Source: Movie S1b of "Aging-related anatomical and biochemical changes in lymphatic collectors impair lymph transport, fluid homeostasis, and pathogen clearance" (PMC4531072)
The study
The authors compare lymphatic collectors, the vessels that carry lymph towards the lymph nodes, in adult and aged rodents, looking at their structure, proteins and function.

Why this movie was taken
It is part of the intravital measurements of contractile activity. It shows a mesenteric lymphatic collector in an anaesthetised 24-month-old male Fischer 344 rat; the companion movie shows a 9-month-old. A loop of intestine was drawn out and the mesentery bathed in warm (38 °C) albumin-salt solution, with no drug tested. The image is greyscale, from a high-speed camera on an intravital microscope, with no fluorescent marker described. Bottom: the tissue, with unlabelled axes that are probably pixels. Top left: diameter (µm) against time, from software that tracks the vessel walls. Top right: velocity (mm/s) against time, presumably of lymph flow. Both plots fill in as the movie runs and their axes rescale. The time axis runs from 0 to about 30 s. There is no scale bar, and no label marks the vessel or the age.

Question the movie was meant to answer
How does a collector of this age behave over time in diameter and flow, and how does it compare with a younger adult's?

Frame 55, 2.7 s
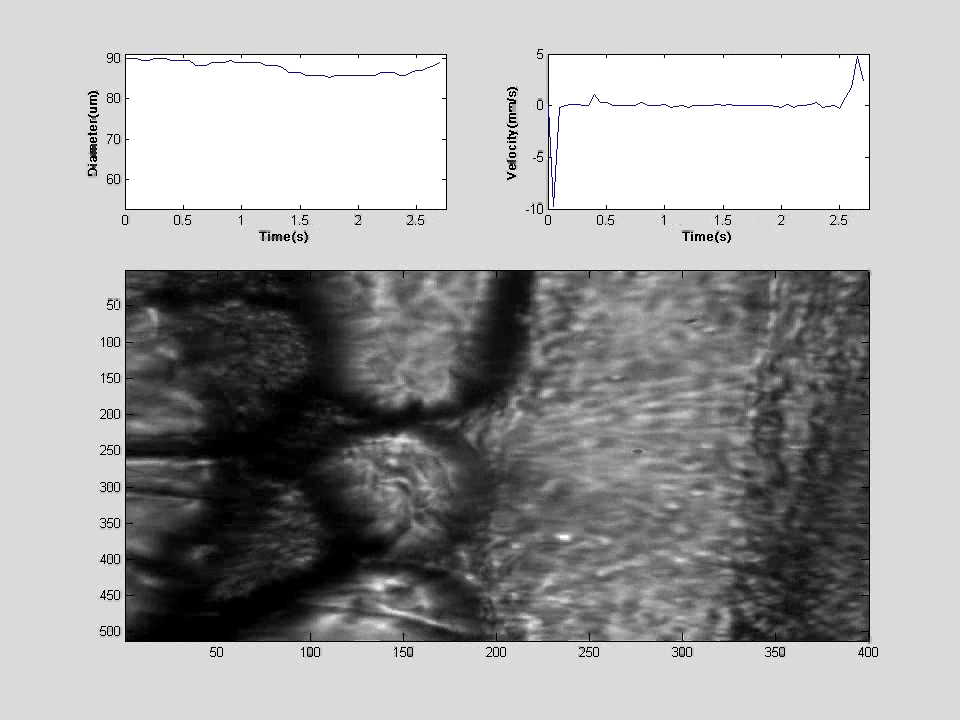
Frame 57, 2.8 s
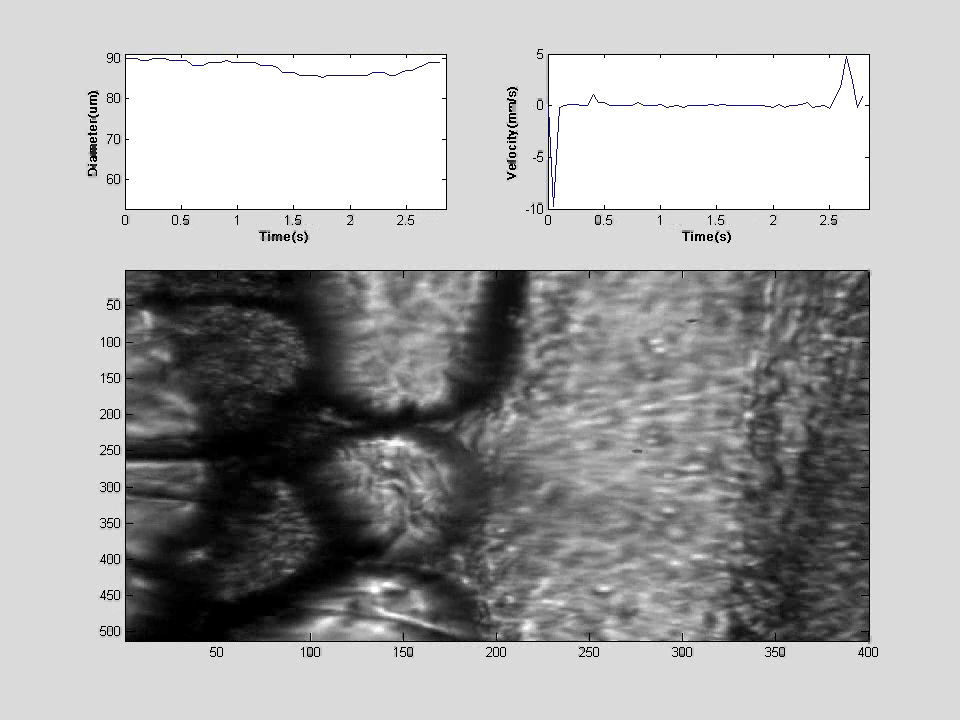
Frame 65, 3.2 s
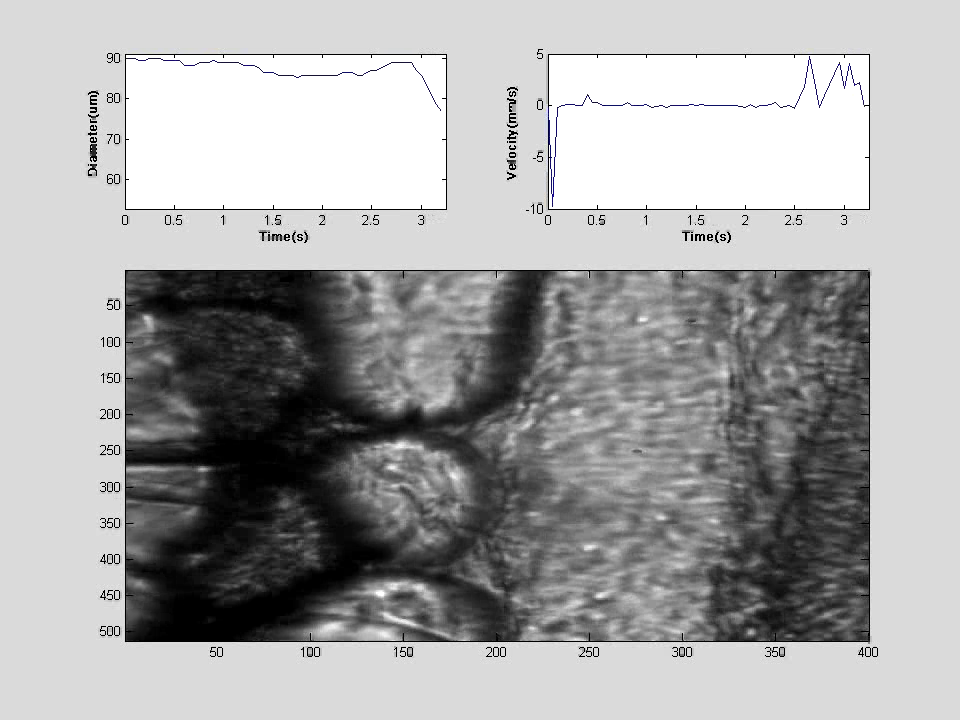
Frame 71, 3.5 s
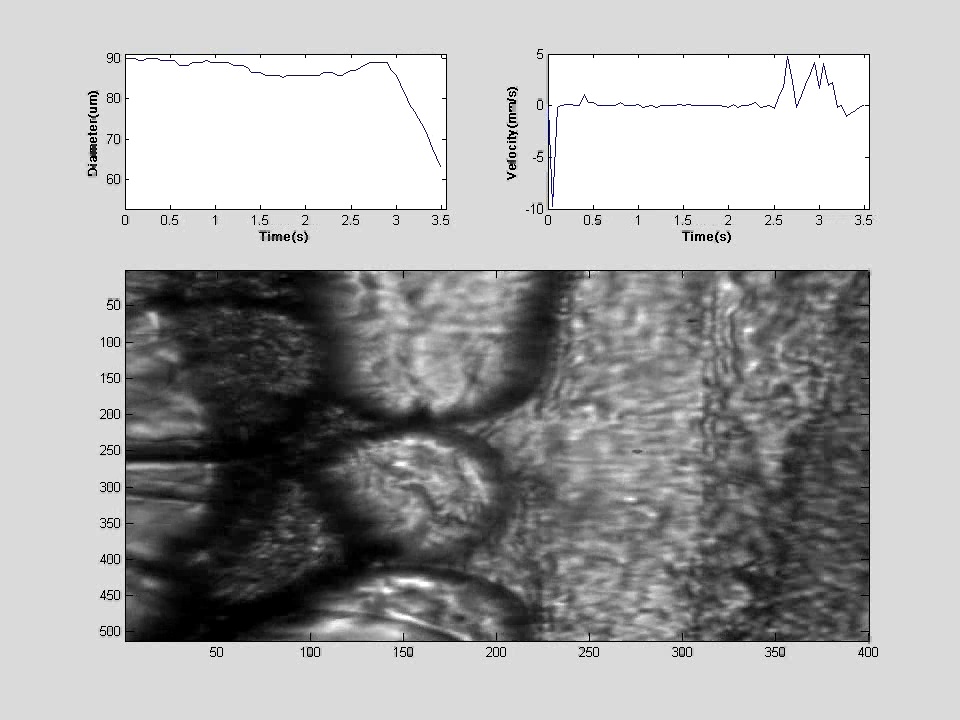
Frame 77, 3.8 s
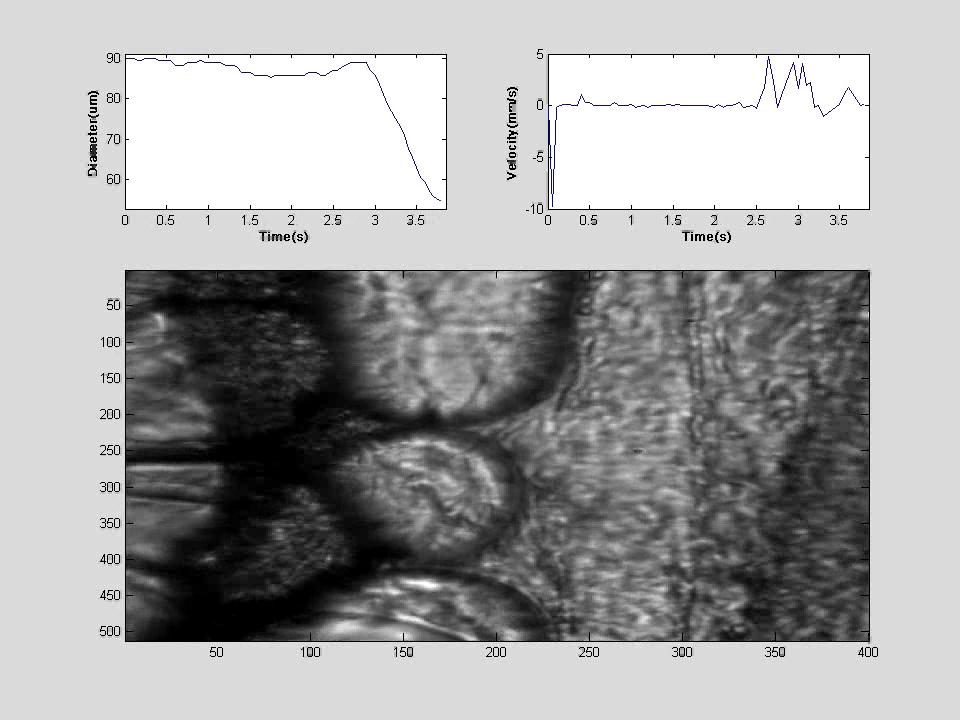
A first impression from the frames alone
The segment may follow an upstream pump only intermittently: inflow pulses are more frequent than local squeezes. Frames: forward pulses start near 2.05, 9.15, 14.9 and 25.55 s, but only the first and last are followed by a local squeeze. Their spacing, about 6 to 10 s, resembles the 6 to 10 s beat interval given in the notes for the 9-month vessel. Inference: an upstream lymphangion may still beat at a more youthful rate while its excitation, or its stretch, fails to recruit this segment. The age-related low frequency would then be partly a coupling failure rather than slow pacemaking. Against this, no pulse was seen between about 20 and 25.5 s, and gut or breathing movement could make weak pulses.

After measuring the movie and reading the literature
Aged lymph vessel skipped two of four surges
In one old-rat lymph vessel filmed for 30 seconds, lymph surged in from the upstream side four times and the wall widened each time, but the segment squeezed after only two of the four, the two that carried it beyond its resting width.

A lymph collector is a chain of small pumps separated by valves. The first reader suggested that this aged segment is pushed from upstream more often than it squeezes. What cannot be tested comes first: no upstream wall or valve is in view, there is no second aged vessel, and flow in the adult movie could not be measured. An upstream beat was never seen.

What is seen is clear. With tissue motion removed, lymph surged forward at about 2.0, 9.0, 14.75 and 25.55 s. Two of the four surges, the first and last, were followed by a local contraction. The wall widened at all four, by about 1-5 um, against quiet-period changes below 0.2 um. Tissue moved less than 2 um during each surge, while lymph moved about 210 and 120 um in the two that could be followed fully; a larger drift at 12 s came with backward flow. The authors' plots show neither middle surge, and their diameter trace lacks the step at 9 s, although it also contains a sudden jump near 6.5 s.

Why did two fail? After contracting, the segment stayed under-filled. The surges at 9 and 14.75 s brought it towards resting width without passing it. The surges at 2.0 and 25.55 s found it at rest and carried it 4-6 um beyond over most of its length, and contraction followed. So 2 of 2 overshooting surges and 0 of 2 others led to contraction. Step size alone does not explain this, because the 9 s step was as large as the successful ones. Final width, surge strength and time since the last beat are inseparable in four events. The middle surges might also be late refilling, a side branch, or equal beats that failed to conduct. Youthful upstream timing is not established: nothing was detected near 20 s.

In the 9-month vessel refilling was smooth, and 3 of 3 testable contractions began without a bulge. Distension is therefore not required for every contraction, and one vessel per age cannot show an age effect.

The paper reports lower frequency and flow, not these surges; Fig 2 stops the aged velocity trace at 8 s. It lists reduced gap-junction proteins without testing coupling. Imperfect coordination is known: the nearest paper I opened cites over 80% coordination in rat mesentery, reduced by a gap-junction blocker. What remains new is one surge-by-surge record in an aged vessel, a new case of a known kind.

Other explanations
(1) Conduction failure between lymphangions, the first reader's idea: about 20%. FOR: gap-junction proteins are listed as reduced in aged collectors; a gap-junction blocker is reported to reduce coordination (citing Zawieja 1993). AGAINST: failed surges look weaker and slower, so equal upstream beats are not shown; the two listed proteins are CXG2 and CXA4, not Cx45, the main muscle-coupling connexin in mouse.
(2) Surges 2 and 3 come from another source (distant or partial contraction, side branch, gut squeeze): about 18%. FOR: smaller, and the upstream tree is out of view. AGAINST gut: tissue moved under 2 um, and a larger drift gave backward flow.
(3) Surges 2 and 3 are late refilling: a drop in local muscle tone, or an inlet valve opening onto standing pressure, widens the wall and draws lymph in without any upstream beat: about 12%. FOR: both occur while the segment is below rest; ordinary refilling at 5.5-7.5 s moved similar volume. AGAINST: flow had nearly stopped by about 8 s and restarted abruptly at 9.0 and 14.75 s. Not excluded by any test here.
(4) Forward flow inhibits contraction by shear/NO: about 3%. Imposed flow makes waves fail in isolated rat vessels; but the fastest surges preceded contractions.
(5) Motion, tracking or codec artefact: about 2%.
A youthful upstream rate is not established: intervals 7.0, 5.8, 10.8 s overlap S1a beats (about 6-10 s), but n = 3 and nothing was detected near 20 s.

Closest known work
NEAREST OPENED: PMC4742072, a modelling paper. It cites Zawieja 1993 (not read) that adjacent rat mesenteric lymphangions are coordinated over 80% of the time and a gap-junction blocker reduces this, and Crowe 1997 that upstream tends to contract first by about 0.5 s in guinea pig, with mechanical and electrical transmission suggested. Same: beats that do not carry over are already known, and so is upstream-first delay. Left as new: a surge-by-surge record of inflow and wall width in one aged vessel, 2 of 4 not followed by contraction.
Other papers opened: PMC12148206 variable entrainment, conduction failure under imposed flow ex vivo, not aged. PMC7600536 Cx45 loss, mouse. PMC6456495 entrainment to oscillatory flow; suggests it may be hampered, citing ageing loss of shear sensitivity. PMC5147819 stretch/NO model with thresholds and refractoriness. PMC10692214 model; cites that neighbours are not always coupled. PMC5454878 ageing review; low frequency in vivo restored by removing NO, which favours a local pacing cause over a coupling cause. PMC9787391 contraction varies along the vessel.
Could not be opened: PMC1159373 (Crowe 1997), PMC2770767. Akl 2011 not read.

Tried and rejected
Cross-correlation without registration: dominated by jitter, redone. Direction of the wall wave: widening and contraction onset differ by at most about 0.15 s between bands except one noisy band, too close to the 50 ms frame interval. Flow in S1a: no usable particle signal. Step size as the predictor of contraction: fails, surge 2 widened as much as surges 1 and 4. Downstream suction: argued against by widening. Tissue drift as the driver: too small, and wrong flow direction at 12 s. Hidden surge near 20 s: none in wall width; flow only partly measurable there. Authors' plots as confirmation: they do not show surges 2 and 3. Not run: adding synthetic motion to the quiet period to measure flow sensitivity.

